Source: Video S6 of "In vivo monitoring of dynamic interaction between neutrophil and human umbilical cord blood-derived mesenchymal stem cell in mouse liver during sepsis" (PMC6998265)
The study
The authors give mice human umbilical cord blood-derived mesenchymal stem cells (hUCB-MSCs) by tail vein, inject lipopolysaccharide (LPS, 0.5 mg/kg, intraperitoneal) 24 h later as a model of sepsis, and image the liver of the living, anaesthetised mouse by two-photon microscopy about 6 h after LPS. They ask how host immune cells and the injected human cells behave together.

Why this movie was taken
It is one of several close-up views of neutrophils and hUCB-MSCs in the inflamed liver of LysM-GFP+/- mice that received both hUCB-MSCs and LPS. Green is endogenous GFP, which the authors use to mark neutrophils; red is CellTracker CMTPX, loaded into the hUCB-MSCs before injection. Single panel. Stacks covering 40 µm depth at 1 µm steps were taken every 60 s; the printed clock runs from 00:00:00 to 00:31:00 (31 min). Scale bar 10 µm.

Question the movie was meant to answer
How do the green cells move and change over time, and what is their spatial relation to the red-labelled material?

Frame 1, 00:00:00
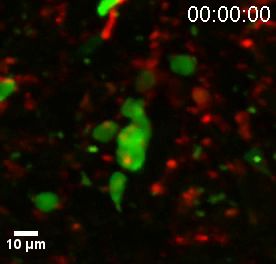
The liver here is about 6 h into LPS-induced inflammation, and its neutrophils are already present, some of them gathered together. The liver's sinusoids are narrow, slow-flowing capillaries lined by endothelium and patrolled by resident Kupffer cells. In other work, endotoxin makes neutrophils adhere in these low-shear vessels without rolling first, then spread and crawl [PMC4330908]. In LysM-GFP liver the brightest cells are almost all neutrophils, while dim ones include monocytes and macrophages [PMC7527534], so the roughly 10 µm bright cells are probably neutrophils.

At least three GFP cells press together in a central cluster, while others sit alone and rounded. Just below the cluster, a pear-shaped cell tapers to a tail pointing away from it, a polarised shape that would suit crawling toward the group, though one frame cannot show direction.

CMTPX was loaded into whole hUCB-MSCs, yet its signal lies mostly in pieces a few micrometres across, with one longer strand beside a bright GFP cell. No intact MSC is obvious; the pieces may be cell fragments, dye taken up by host phagocytes, or partly autofluorescence. In other mice, label from infused MSCs was mainly in the liver by 24 h, but living MSCs were recovered only from the lungs [PMC3458305]. Several GFP cells show CMTPX spots within their outlines. In the study's rotated three-dimensional view of this field, the cluster's main spots stay in or on the cluster as the view turns, so they share its depth. The spot over the separate dim cell to its left slides off, so that one was overlap. A swallowed spot and one stuck to the surface would still look alike.

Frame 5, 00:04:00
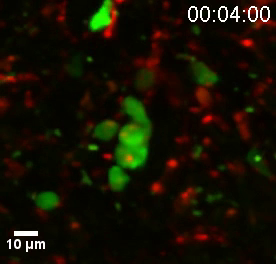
The neutrophil-like GFP cells are behaving in two ways: some crawl while the cluster holds its place. The pear-shaped cell pulls in its tail within the first minute, leaves a GFP speck near where the tail ended, and rounds up against the base of the cluster. This supports the earlier reading that it was heading toward the group. Rear contraction by actomyosin probably drove the retraction, and the speck may be shed membrane.

Right of the cluster, a rounded cell polarises, trails a thin tail and advances about 9 µm in 4 min, until its front meets a rounded, weakly CMTPX-positive body. The bright cell above slides along the CMTPX strand, which barely moves, so contact there does not mean cargo. Likewise, the cell at the left edge departs while the adjoining CMTPX material stays behind.

The clustered cells keep their CMTPX spots, but they have hardly moved, so uptake there remains untested. Sustained adhesion probably holds them together.

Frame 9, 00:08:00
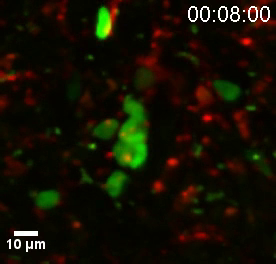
The crawling GFP cell right of the cluster gives the clearest test of uptake so far, and it argues against cargo in that cell. It glides past the weakly CMTPX-positive body without stopping, covering about 11 µm in 4 min (near 3 µm/min), while that body stays put. The orange flecks seen over the crawler at 4 min are gone once it is clear, so they were probably overlap in depth. Its thin tail stays behind as a separate strip, which could be shed membrane or a fixed structure it had been touching.

The bright upper cell shortens from behind and slides a few micrometres along the CMTPX strand, suggesting contact-guided crawling, perhaps along a vessel wall.

The cluster holds, although its top cell bends and reshapes, so these cells remain motile while adherent. The cell at its base, which I described as rounding up against the group, now backs off about 2 µm and a gap opens: its contact was loose. Spots in the clustered cells persist, but without travel they remain ambiguous.

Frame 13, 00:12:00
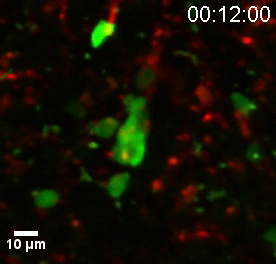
The neutrophil-like GFP cells keep searching while the cluster stays anchored, and the crawlers still travel without taking CMTPX material along. The crawler on the right turns and covers about 8 to 9 µm, ending with its edge against a GFP speck and the end of a CMTPX rod. Neither has shifted, so this is contact in projection and not yet capture. On the other side of the cluster, a much dimmer GFP cell, perhaps deeper or a low-expressing monocyte, crawls about 9 µm past a weak CMTPX body and also leaves it in place.

The bright upper cell reaches the lower end of its strand and swings its front away, while its rear still overlaps CMTPX there. That fits the strand guiding its path, with rear adhesions probably releasing last. On the far right, another cell pulls in its tail and rounds up around a stationary GFP speck, and a new GFP cell enters at the lower right edge.

Within the cluster, the top cell's bent tip dwindles as a broader lobe forms beside it, probably actin-driven repolarisation on a held base. The cell below points toward the group again but does not close the gap. CMTPX spots in the clustered cells remain untested.

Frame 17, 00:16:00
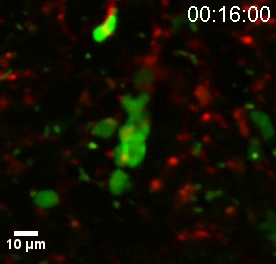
The neutrophil-like cells keep probing, and the right-hand crawler again fails the uptake test. It rounds the end of the CMTPX rod and travels about 12 µm in 4 min, leaving both the rod and the GFP speck behind, so that contact was not capture.

The bright upper cell corrects my last reading: its rear was not about to let go. It briefly stretches its free end away from the strand, then withdraws it and shifts back up along the strand. It probably remains anchored there, with its leading side reversing.

In the cluster, the top cell now pushes out two lobes from a narrow neck. The left one curls beside a small CMTPX spot before broadening, but the spot stays at its edge, so engulfment is not shown. Competing actin-rich fronts on a held base would explain this fork. Above the fork, a dim rounded body, weakly positive for GFP and CMTPX, stretches briefly down toward it at about 13 min, so it is probably a living cell or has one passing over it. The cell below the cluster blunts its pointed end and nearly closes its gap with the group, another loose approach. The clustered cells' CMTPX spots persist, still untested by travel.

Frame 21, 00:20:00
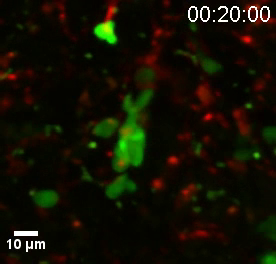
The neutrophil-like cells give mixed evidence on uptake this time. In the cluster, the lower-left cell shifts about 3 µm down, and its CMTPX spot moves gradually with it while neighbouring debris stays still. This is the first hint of cargo, though a spot stuck to the surface would move the same way. On the cluster's upper right flank, GFP withdraws and leaves weak CMTPX material outside, so that overlap was probably projection.

The top cell's fork deepens: its left lobe swells, then thins, while the right one lengthens and the neck narrows. The right tip comes up, in projection, to the CMTPX-positive lower edge of the dim rounded body above, so it may be probing that body. One front may be winning, but neither has let go. The cell below also splits into two lobes.

The bright upper cell pulls down off part of the strand, rounds up, then extends a new lobe sideways, its overlapping end still held.

A faint GFP cell travels roughly 22 µm (5 to 6 µm/min) from the top right, past a curved GFP strip. It sharpens as it comes, perhaps by changing depth. At the right, another cell stretches away from its GFP speck, which stays behind.

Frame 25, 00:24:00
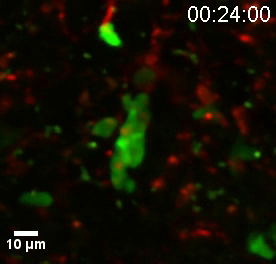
The neutrophil-like cells tighten the cluster while roaming cells keep sampling CMTPX material. The cell below the group finally makes contact: its gap closes within a minute as the lower-left cluster cell reaches down, and by 24 min their outlines run together. Adhesion probably stabilises this contact, though the cells could overlap in depth. The lower-left cell's CMTPX spot shifts about 1.6 µm further in the same direction, so cargo remains plausible but unproven.

My guess that one front of the top cell was winning does not hold: its right lobe shortens away from the dim body, both lobes remain, and in the last minute GFP spreads back over the stationary CMTPX material on the flank, suggesting repeated probing.

The fast crawler covers about 20 µm (near 5 µm/min), skirting one CMTPX body before stretching across a brighter spot. Neither moves with it, so capture is not shown.

The bright upper cell commits to its new lobe: the opposite flank withdraws, and the lobe becomes the leading end of a cell elongating away from the strand, still held there at its rear. At lower left, a cell that had stayed rounded and in place elongates, and its body shifts about 3 µm over a fixed GFP speck.

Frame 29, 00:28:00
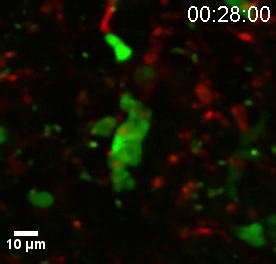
The bright upper cell finally releases its end-hold on the CMTPX strand. It stretches away over about three minutes, then its rear clears the strand in the last minute as its front broadens, moving its body about 7 µm. Forward pull on a held rear, followed by de-adhesion and contraction, would explain this order. The strand stays in place and its lower end is uncovered, so this long contact ended without visible uptake.

In the cluster, the top cell resolves its fork: its right lobe withdraws after 26 min while the left persists and swells, so one front now dominates. GFP still covers the stationary CMTPX material on the flank. The cell below stays joined, supporting a stable contact, and the lower-left cell's CMTPX spot barely moves, so cargo remains unproven.

The fast crawler leaves its bright CMTPX spot behind by 26 min and fades toward the faint cell at the GFP speck, probably changing depth. Faint GFP then spreads there, but I cannot separate the two cells. At lower right, another cell repolarises and crawls inward.

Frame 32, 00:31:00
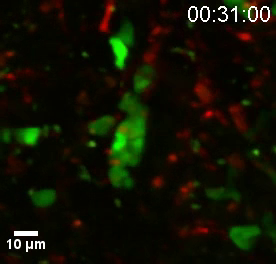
The neutrophil-like cells are still recruiting into this patch at the end, and the cluster's upper front becomes the site of exchange. At 30 min the top cell forks again: its surviving left lobe dims but stays, and a new, brighter lobe rises beside it to the dim, weakly GFP- and CMTPX-positive body. By 31 min brighter GFP about 6 µm across overlaps that body, and only a dim link, if any, joins it to the cluster. Its projected area, about 30 µm², is smaller than that of most single GFP cells measured here (about 45 to 65 µm²). A front may have pulled free, or a whole cell may have moved up while partly hidden; depth overlap could also explain it.

A bright cell crawls in from the left edge, its front advancing about 14 µm in 3 min (4 to 5 µm/min), to reach stationary GFP specks. A dimmer cell comes down beside the CMTPX strand and meets the bright upper cell, which has moved about 2 µm further off. The strand stays put. The lower-left cell that had elongated rounds up and moves most of the way back.

The lower-left cluster cell's CMTPX spot hardly moves in these 3 min, but since the start it has travelled about 6 µm relative to fixed debris, consistent with cargo held in or on the cell. The crawlers I could follow leave CMTPX material behind, so uptake in the cluster is likelier than among them, but still unproven.

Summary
In this LPS-inflamed liver, LysM-GFP cells, probably mostly neutrophils, divide into an anchored cluster and roaming crawlers amid largely stationary CMTPX material. In other work, endotoxin promotes neutrophil adhesion in sinusoids, followed by crawling along the vessel [PMC4330908], a movement driven by actomyosin.

At 0 min, at least three GFP cells are already clustered. Their group holds for 31 min, though its members keep reshaping. The top cell forks by 16 min, its left front dominates by 28 min, and at 30 min it forks again, sending a new lobe up to a dim body above it. A cell below, loosely touching at 4 min, backs off by 8 min and joins by 24 min, probably through stabilised adhesion.

Meanwhile, crawlers move at about 2–6 µm/min, polarise and turn, passing CMTPX bodies at 8, 12, 16 and 28 min without carrying them off. The bright upper cell slides along, reverses on and hangs from a CMTPX strand, releasing it at 28 min. New cells arrive late, so recruitment continues, but nothing resembling a rapid swarm forms.

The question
The movie answers partly. It shows clearly that GFP cells crawl, probe and cluster, and that several repeatedly contact CMTPX material (0, 8, 12, 16, 24 and 31 min). Contact is often brief, and every crawler I could follow left the material behind. The bright upper cell is the strongest example: its strand remains at 31 min. The cluster is different. In the study's rotated view at the start, its main spots stay in or on the cells, so simple depth overlap does not explain them. One spot also travels with its cell, about 6 µm over 31 min and mostly between 12 and 24 min, while nearby debris stays fixed. That favours cargo, but attachment to the surface would look the same. No intact hUCB-MSC is evident. In the study's LPS-only movie, GFP cells also crawl and gather into larger clumps, so clustering does not need MSCs. That field has a lower magnification, so the two movies cannot show whether MSCs alter how much neutrophils cluster.

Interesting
1. CMTPX spots persist in the anchored cluster, while followed crawlers carry none clearly. Uptake may slow cells, or these cells may have held still because they were adhering to one another. In a companion movie, a GFP cell crawls tens of micrometres with a CMTPX body, so cargo need not stop a cell. Confidence is low, with few cells. Ly6G, CCR2 and F4/80 labelling, with depth-resolved tracking, would test this.

2. Small GFP specks and strips stay fixed while cells visit and leave them. They could be shed membrane, debris or processes of resident cells; autofluorescence is possible. Their persistence is clear, their identity is not. Membrane and nuclear dyes, spectral imaging and unlabelled controls would help.

3. The rounded, weakly GFP- and CMTPX-positive body above the cluster keeps its place but is not inert. It stretches toward the cluster at 13 min, a lobe comes up to its edge at about 20 min, and brighter GFP overlaps it at 31 min. In LysM-GFP liver, dim cells include monocytes and macrophages [PMC7527534], so it could be a macrophage holding MSC material and drawing repeated visits. Confidence is low because depth also dims cells and the movie ends there. Longer imaging with F4/80 and a human-specific marker would test it.

